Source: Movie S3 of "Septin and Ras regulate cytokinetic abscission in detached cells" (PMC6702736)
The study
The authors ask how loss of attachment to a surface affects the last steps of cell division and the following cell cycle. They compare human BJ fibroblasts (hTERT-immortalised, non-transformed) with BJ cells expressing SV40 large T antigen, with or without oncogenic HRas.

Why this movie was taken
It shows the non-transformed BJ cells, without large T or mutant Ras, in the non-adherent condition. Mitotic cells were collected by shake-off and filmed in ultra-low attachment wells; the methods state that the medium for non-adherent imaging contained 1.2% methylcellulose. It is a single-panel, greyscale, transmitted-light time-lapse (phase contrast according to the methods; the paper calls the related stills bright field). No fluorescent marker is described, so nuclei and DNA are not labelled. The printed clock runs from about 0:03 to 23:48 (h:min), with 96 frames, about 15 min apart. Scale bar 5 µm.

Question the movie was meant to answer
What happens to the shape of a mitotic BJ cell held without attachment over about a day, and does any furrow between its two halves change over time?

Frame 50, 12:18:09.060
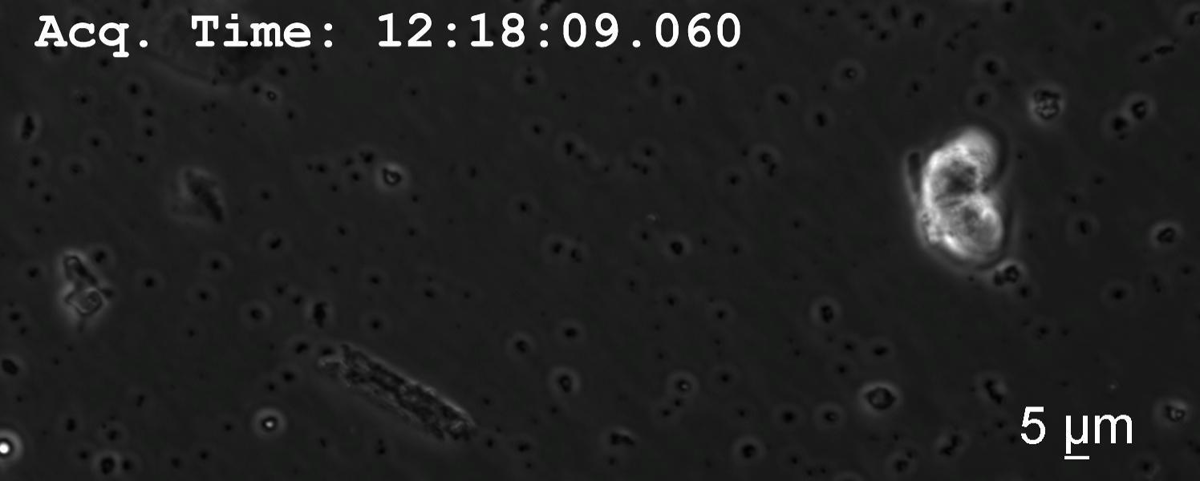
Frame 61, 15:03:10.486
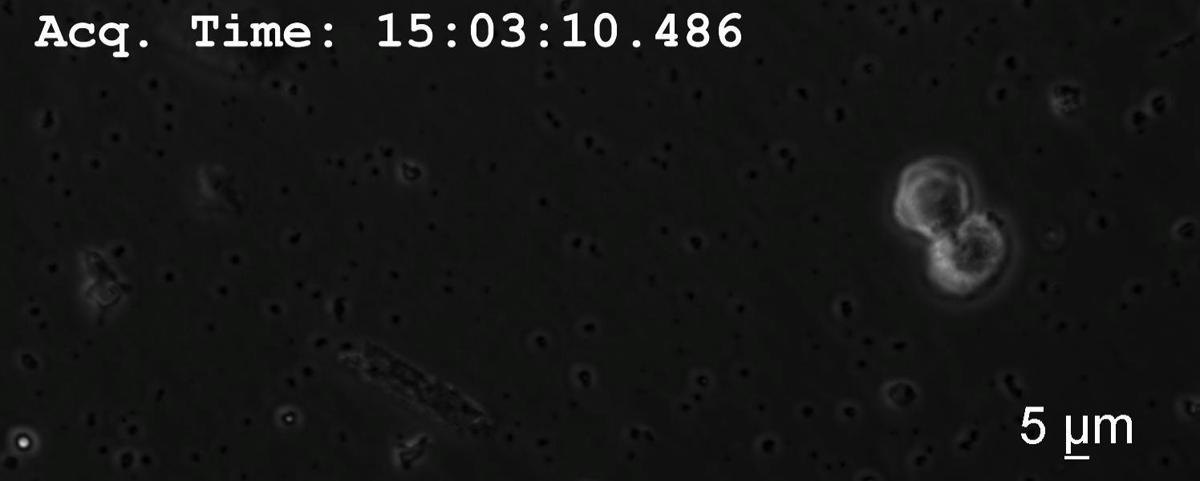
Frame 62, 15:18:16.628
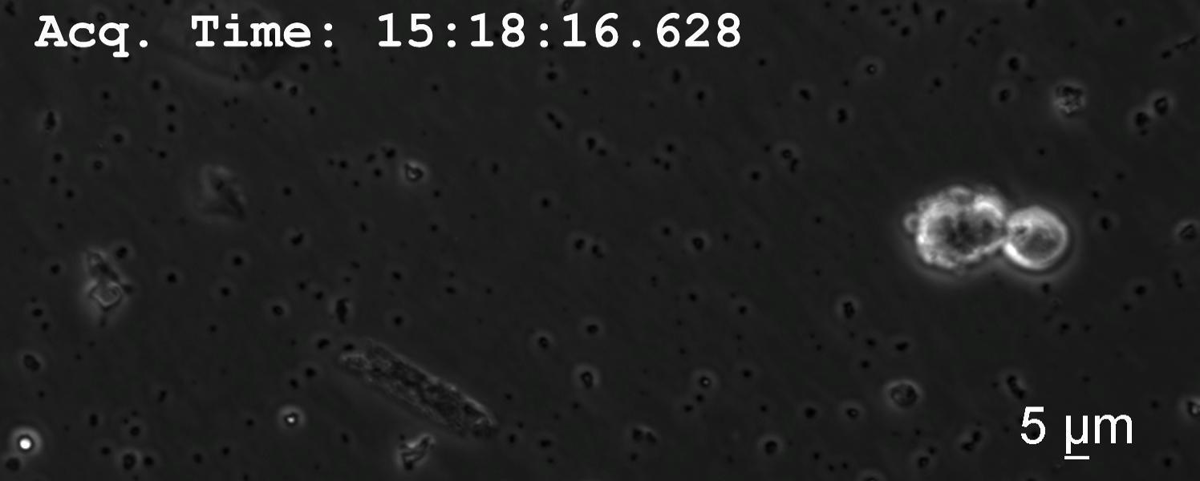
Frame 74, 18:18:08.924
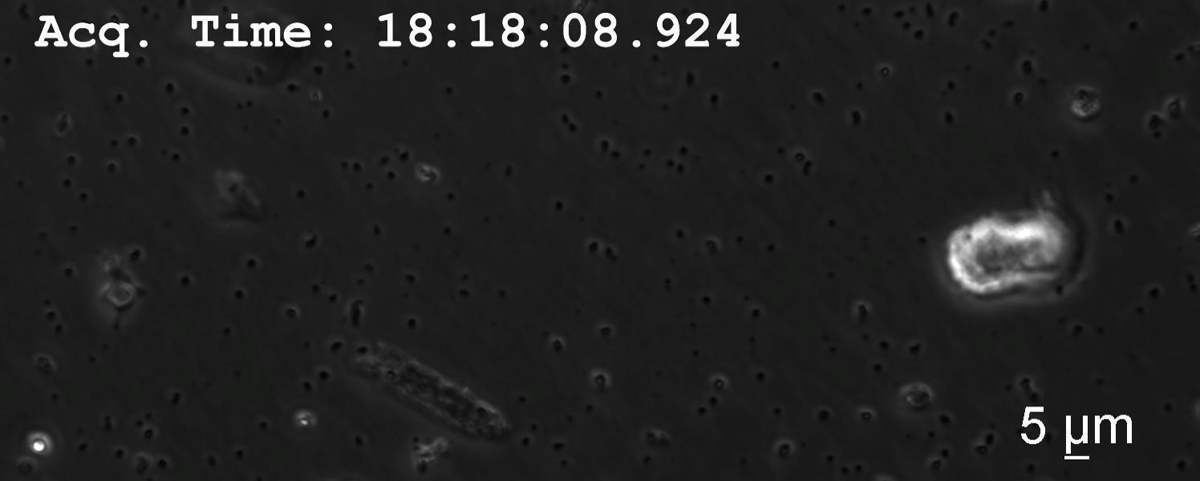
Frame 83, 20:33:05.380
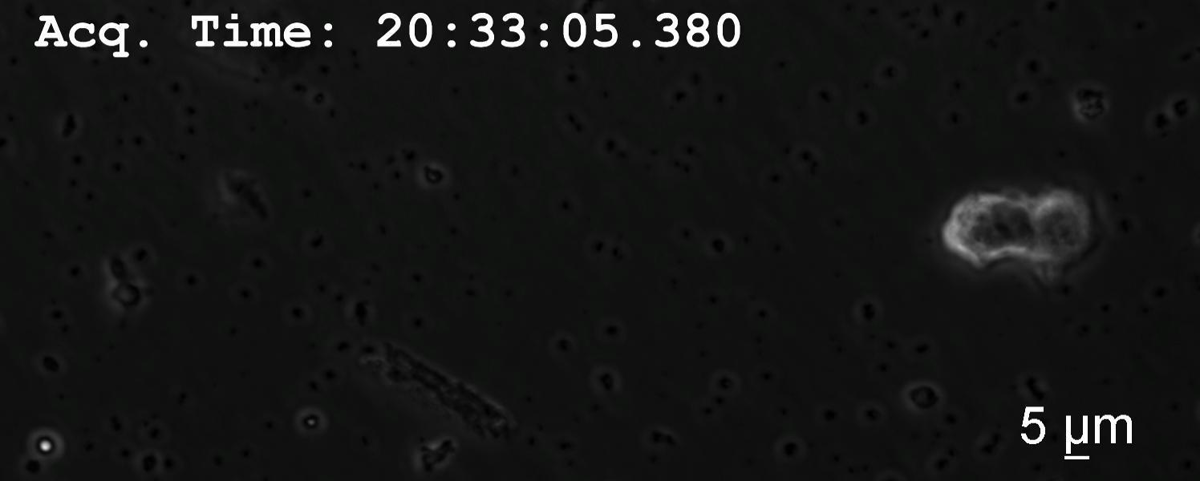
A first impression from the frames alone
Waist looks tightest when the poles are blebbing, suggesting pulses of shared contractility. Seen: the waist is mostly 10-14 µm, but about 9 µm at 11:33, when the body reaches about 35 µm with knobbly outgrowths at both poles just before the strongest bout. It is about 8-9 µm at 21:03, beside a polar bleb. In calmer views such as 7:33 and 18:18 it is shallow. Known: equatorial actomyosin tension and cortical pressure drive both furrowing and polar blebs. Inference: the old equator may keep a contractile or stiffer zone that tightens again during contractile episodes many hours after mitotic exit, rather than being a passive relic. Viewing angle is a serious alternative, because the cell turns.

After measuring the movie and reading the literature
Waist narrows in some late blebbing bouts
In one floating fibroblast that failed to split, the visible waist between its halves was narrower in two of the four blebbing bouts that could be measured, but what narrows it was not tested and the true connection between the halves is probably hidden.

What drives the waist cannot be tested here: one cell, no depth, no contractile marker, no drug. What can be tested is whether the waist narrows with blebbing.

A fibroblast kept off any surface starts to divide but cannot finish, and its two lobes remain joined. The first reader saw this waist tightest when the poles were blebbing and proposed shared pulses of contraction.

Narrow waists are really there. At 11:33 the stretched cell, knobbly at both poles, has an 11.6 µm waist; at 21:03, beside a large bleb, 9.8 µm. But the rule holds in only two of four measurable bouts. The long bout from 11:33 and the one near 21:15 are narrower than the quiet periods on both sides. The first, at 8:30-10:18, is not, nor is the single frame at 19:03.

Statistics depend on the window. In the window the reader chose, bleb frames are about 1 µm narrower. Including the first bout the difference is 0.1 µm (p=0.44), and it reverses without tilted frames. Removing a slow narrowing over the day leaves a clear late association and a marginal overall one (p=0.06-0.08). My first comparison, before removing failed fits, was not significant. Labels and most waist positions were set by eye.

Viewing angle also matters. In another cell, with no obvious blebs, the waist swings from 65 to 84 pixels and looks widest in the shortest view. That cell carries Ras and may truly change shape.

The paper suggests a different meaning for the waist. In other suspended BJ cells septin-7 stays between the lobes while anillin leaves, and the authors infer that the bridge is too narrow for centrosomes to pass. If so, a 10-15 µm outline is not a ring diameter but mostly two lobes pressed together, which would narrow when they round up or are pulled apart. This is inference; phase contrast does not show the bridge.

Fig. 2a's 12 h panel appears to be the 11:33 frame with its poles cropped, so the deep waist is shown but its timing is not discussed. Nearest mechanism: nocodazole-treated non-adhering cells contract through RhoA and myosin. I found no report linking an old failed furrow to later blebs; only that timing, in one cell, would be new.

My judgement: changing contact between lobes 60%, viewing angle 20%, equatorial pulses 12%, bias 8%. A membrane label with a myosin reporter, in three dimensions, would decide.

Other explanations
1. Viewing angle alone, about 20%. For: some late frames have one lobe out of focus; in S7 the widest waist comes with the shortest outline (84 px at 109 px), though S7 may truly change shape. Against: 47 and 85 are long, two-lobed and nearly in focus; the detrended late association survives removing tilted frames.
2. Equatorial contraction pulses shared with polar blebs, about 12%. For: frame 47 precedes the large bleb of 48; 2 of 4 bouts; the waist partly widens after 85-87 (10.2 to 11.7); RhoA and myosin gather at contraction invaginations in nocodazole-treated mitotic cells. Against: 35-42 and 77 fail; narrowing precedes the bleb at 85; anillin has left the waist; no contractile marker imaged.
3. Placement and labelling bias, about 8% as sole cause. For: one cell, by eye, 15 min sampling; significance changed after I removed failed fits. Against: the waists at 47 and 85-87 are plain to the eye.

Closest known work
Nearest for the cell: PMC6702736 (source, opened). Same condition; septin-backed waist kept for a day; no waist-bleb timing. What is left as new is only the time course of waist width against blebs, in 1 cell.
PMC5823655 (opened, passages): suspended BJ cells keep septin-7 along the furrow after midbody proteins go; no returned passage describes blebs or waist changes.
Nearest for the mechanism: PMC2705188 (opened, passages). RhoA/myosin contractions in non-adhering interphase and mitotic cells, both proteins at furrow and invaginations; caused by microtubule loss, and the authors say they are not blebbing events. No old failed furrow in those passages.
PMC4275901 (opened, passages): myosin-driven slow shape fluctuations in suspended 3T3 fibroblasts held by beads; no waist.
PMC3913557 (abstract only): cytokinesis-like equatorial actomyosin elongates non-dividing notochord cells.

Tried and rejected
Threshold masks and automatic neck search: bleb necks and dark interiors were mistaken for the waist. Waist/lobe ratio as main evidence: blebs inflate the lobe width. Frames 57, 58, 60, 61, 64, 67, 68, 78, 93, 94: equator not identifiable or lobe out of focus, so much of bout 47-67 is unsampled (11 usable frames). Formal match of Fig. 2a to frame 47: not run. Searches 24-26, 31, 32, 35, 37 showed no report of waist-bleb coupling in an old failed furrow; they cover open PMC titles and abstracts only.

